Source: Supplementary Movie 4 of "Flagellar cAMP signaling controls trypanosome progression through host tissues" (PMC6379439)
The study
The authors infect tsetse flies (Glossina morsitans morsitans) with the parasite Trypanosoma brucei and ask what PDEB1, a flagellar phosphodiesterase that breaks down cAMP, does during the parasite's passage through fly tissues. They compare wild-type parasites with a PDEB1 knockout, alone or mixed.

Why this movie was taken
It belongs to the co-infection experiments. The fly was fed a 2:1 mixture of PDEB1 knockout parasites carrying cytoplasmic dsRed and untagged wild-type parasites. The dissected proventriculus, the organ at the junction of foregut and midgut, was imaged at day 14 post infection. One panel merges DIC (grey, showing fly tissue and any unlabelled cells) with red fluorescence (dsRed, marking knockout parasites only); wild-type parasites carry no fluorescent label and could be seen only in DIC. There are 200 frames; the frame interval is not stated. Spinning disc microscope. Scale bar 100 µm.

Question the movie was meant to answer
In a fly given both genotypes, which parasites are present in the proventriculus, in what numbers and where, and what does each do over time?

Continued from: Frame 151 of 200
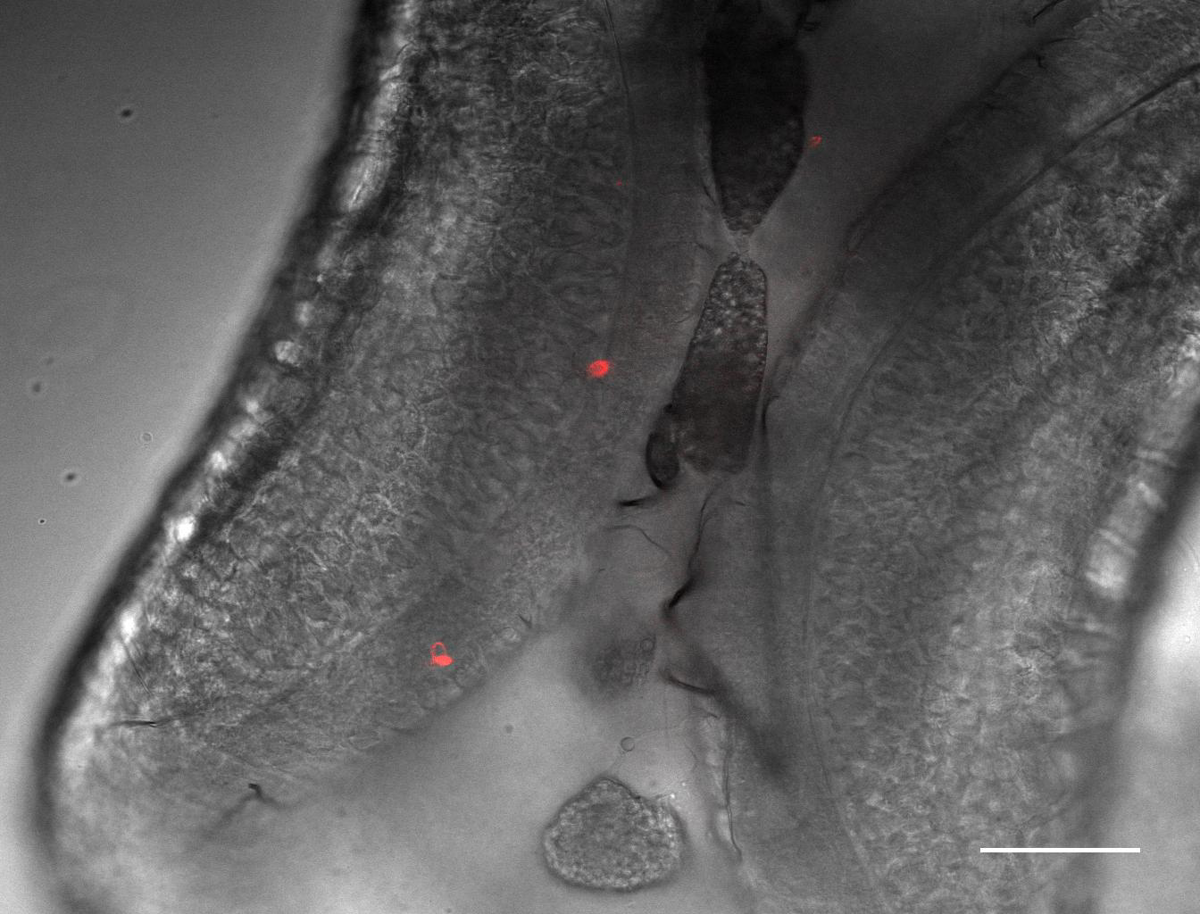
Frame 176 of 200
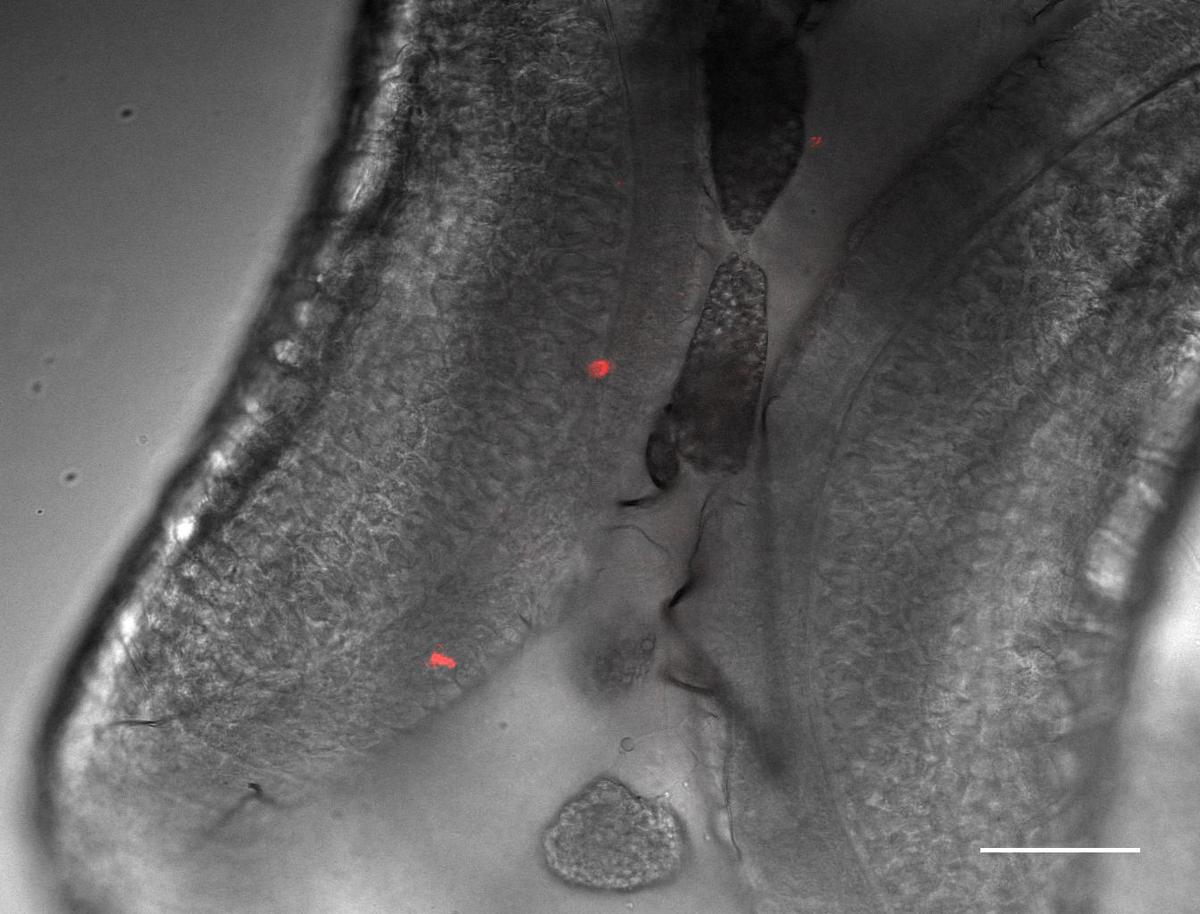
The knockout trypanosome stays folded this time and makes no visible reach toward the inner tissue margin. The thin loop on its dense base holds for roughly the first two thirds of the interval, dimming slightly, then fades over a few frames and leaves a compact bar about 17 µm long. The thin part has probably been drawn against the rest of the body, or the loop has turned edge-on or out of focus; faint dsRed remains where it stood.

The cell is therefore quieter than before, so bending is probably intermittent or restrained by the surroundings. "Reach-and-fold cycle" in my earlier notes implied too regular a rhythm. Fatigue after dissection, light damage or altered flagellar control could each contribute. The neighbouring unlabelled swarm does not slow down, which argues against a decline of the whole preparation, though light damage specific to this cell remains possible.

Early in the interval a slender body without dsRed slips from the outer flank of the organ into the surrounding fluid and leaves view within about five frames, much faster than the knockout has moved. It is most likely a wild-type trypanosome escaping the dissected tissue or swimming across its surface. The knockout gains no ground, the rounded signal stays inert, and no other motile knockout appears.

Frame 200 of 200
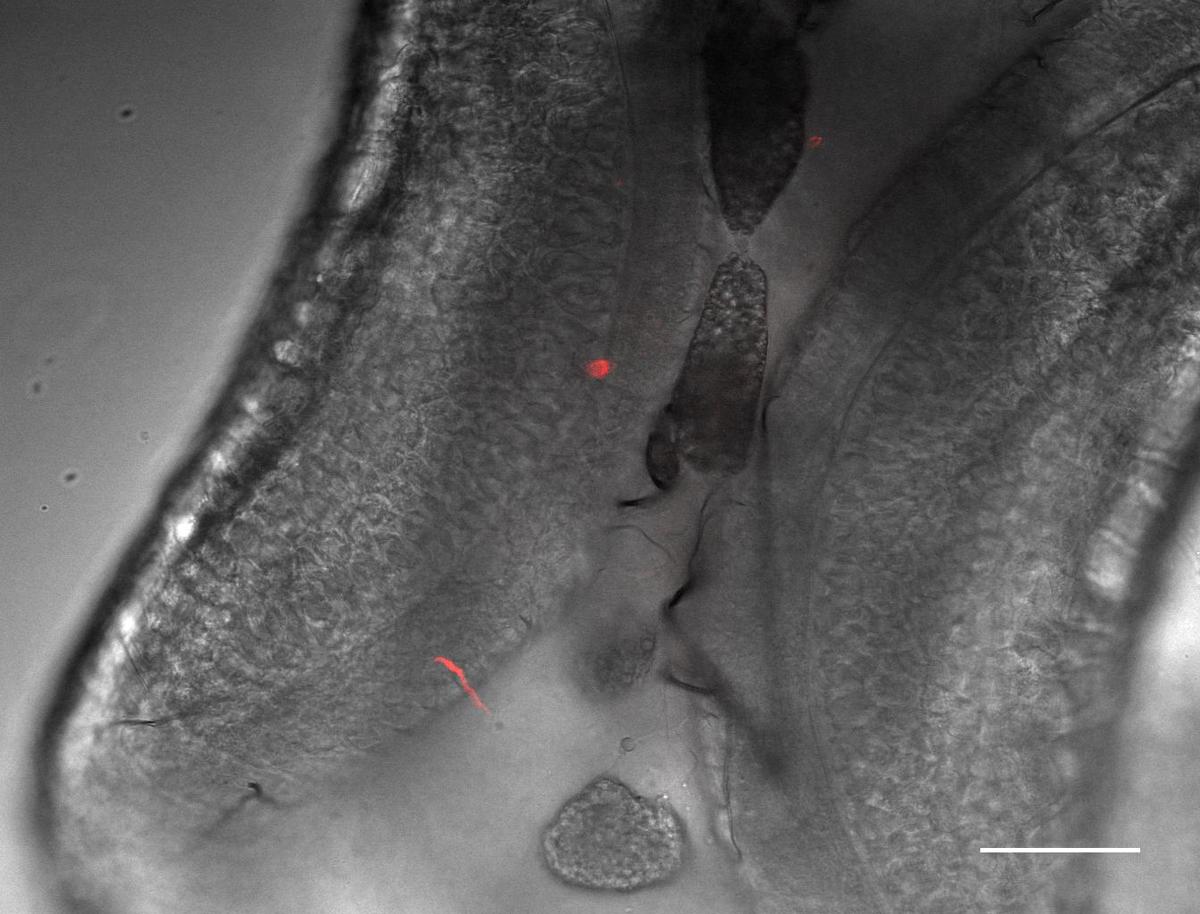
The knockout trypanosome unfolds again into its straightest form so far. It first stays a short hook, tightens into an upright bundle about midway, then feeds a thin end steadily toward the inner tissue margin. The dense base thins as the thread lengthens, until one gently curved body of about 45 µm, as long as its early arch, reaches just past the margin. This supports the dense part being folded body, and strongly favours one long proventricular-form cell, though two cells aligned end to end cannot be excluded. The opposite end stays within a few micrometres of its spot, so holding or wedging there regains support. Renewed extension argues against the earlier quiet phase being irreversible fatigue or light damage.

Over the movie, this co-infected organ shows a dense, confined swarm of unlabelled, probably wild-type cells, several unlabelled swimmers outside it, one clearly motile knockout that bends without travelling, and an inert rounded signal. The swarm's moving area is more than a hundred times the knockout's own outline, so in this plane wild-type cells appear to outnumber knockouts overwhelmingly, against a 2:1 excess of knockouts fed. That is what a knockout failing to reach or persist here would look like, even with wild-type company. The movie alone cannot say where knockouts were lost, or show that PDEB1 loss causes this cell's lack of progress.

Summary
Trypanosomes that colonise the tsetse midgut reach the proventriculus by swimming. From other work, they first cross from the bloodmeal into the space outside the peritrophic matrix. PDEB1 limits flagellar cAMP, so its loss could disturb that journey. At day 14 of this co-infection, a dense swarm of unlabelled cells, most likely wild-type trypanosomes, moves throughout the movie in a forked band between the folded layers on one side of the organ. The tissue beside it and the opposite wall stay still, and no clear dsRed-positive cell lies within it.

dsRed shows one clearly motile knockout at the swarm's lumen-facing edge. It stretches to about 45 µm by frame 15, is a multi-pronged bundle by frame 51, a coil about 12 µm across at frame 101 and a loop on a dense base at frame 151. After a quiet phase it straightens to about 45 µm at frame 200. It never travels more than some 15 µm. Flagellar beating is the likely motor, so PDEB1 loss has not abolished force generation in this cell. Confinement, a tether or poorly coordinated beating could prevent progress. A rounded dsRed signal stays inert, a faint profile persists beside the dark central material, and a small dot fades.

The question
The movie answers much of it for this plane. Knockouts are present but scarce: frames 1–200 show one motile cell, plus the rounded signal, the dot and the faint profile, which may be cells or remnants. No other motile knockout enters.

Unlabelled cells are abundant. The swarm holds the same area, over a hundred times the knockout's outline, and stays active from start to end. Single unlabelled swimmers also appear in the central space (frames 44–49, 58–85 and 95–107), at the opposite outer edge (62–74) and in the fluid outside (94–115 and 151–156). Identity rests on shape, movement and lack of dsRed, and cells within the swarm cannot be counted. Knockouts that had lost dsRed would be missed. One focal view of one organ cannot place parasites relative to the peritrophic matrix, give an exact genotype ratio or show where knockouts were lost.

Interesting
First, knockouts were fed in twofold excess, yet appear vastly outnumbered here. Wild-type company therefore probably does not restore their numbers; I am fairly confident of the imbalance, less of its cause. Companion movies of flies given dsRed wild-type parasites show many labelled cells in single planes of the proventriculus, so dsRed can reveal crowded parasites in this tissue. Genotype-specific PCR at several days and gut sites, with knockout-only flies and tags swapped, would test this.

Second, the motile knockout bends without travelling, and one end often stays near its spot. A loose tether or narrow pocket seems plausible, with low to moderate confidence: in a companion movie isolated knockouts bend and change position in free medium, and other trypanosomes bend strongly when confined in tsetse tissue (PMC5570225). Fast three-dimensional imaging with a flagellar label and stained peritrophic matrix, comparing neighbouring wild-type cells, could separate attachment from faulty beating.

Third, the knockout's 45 µm length suits a long proventricular form, close to the 40 µm unlabelled swimmer (frames 101–115), so a cell lacking PDEB1 may still develop there. The inert rounded signal, similar in size to the coiled cell, could be a dying knockout, a curled living one or residue; my confidence is low. Nucleus and kinetoplast staining, stage markers and a viability dye would test both.

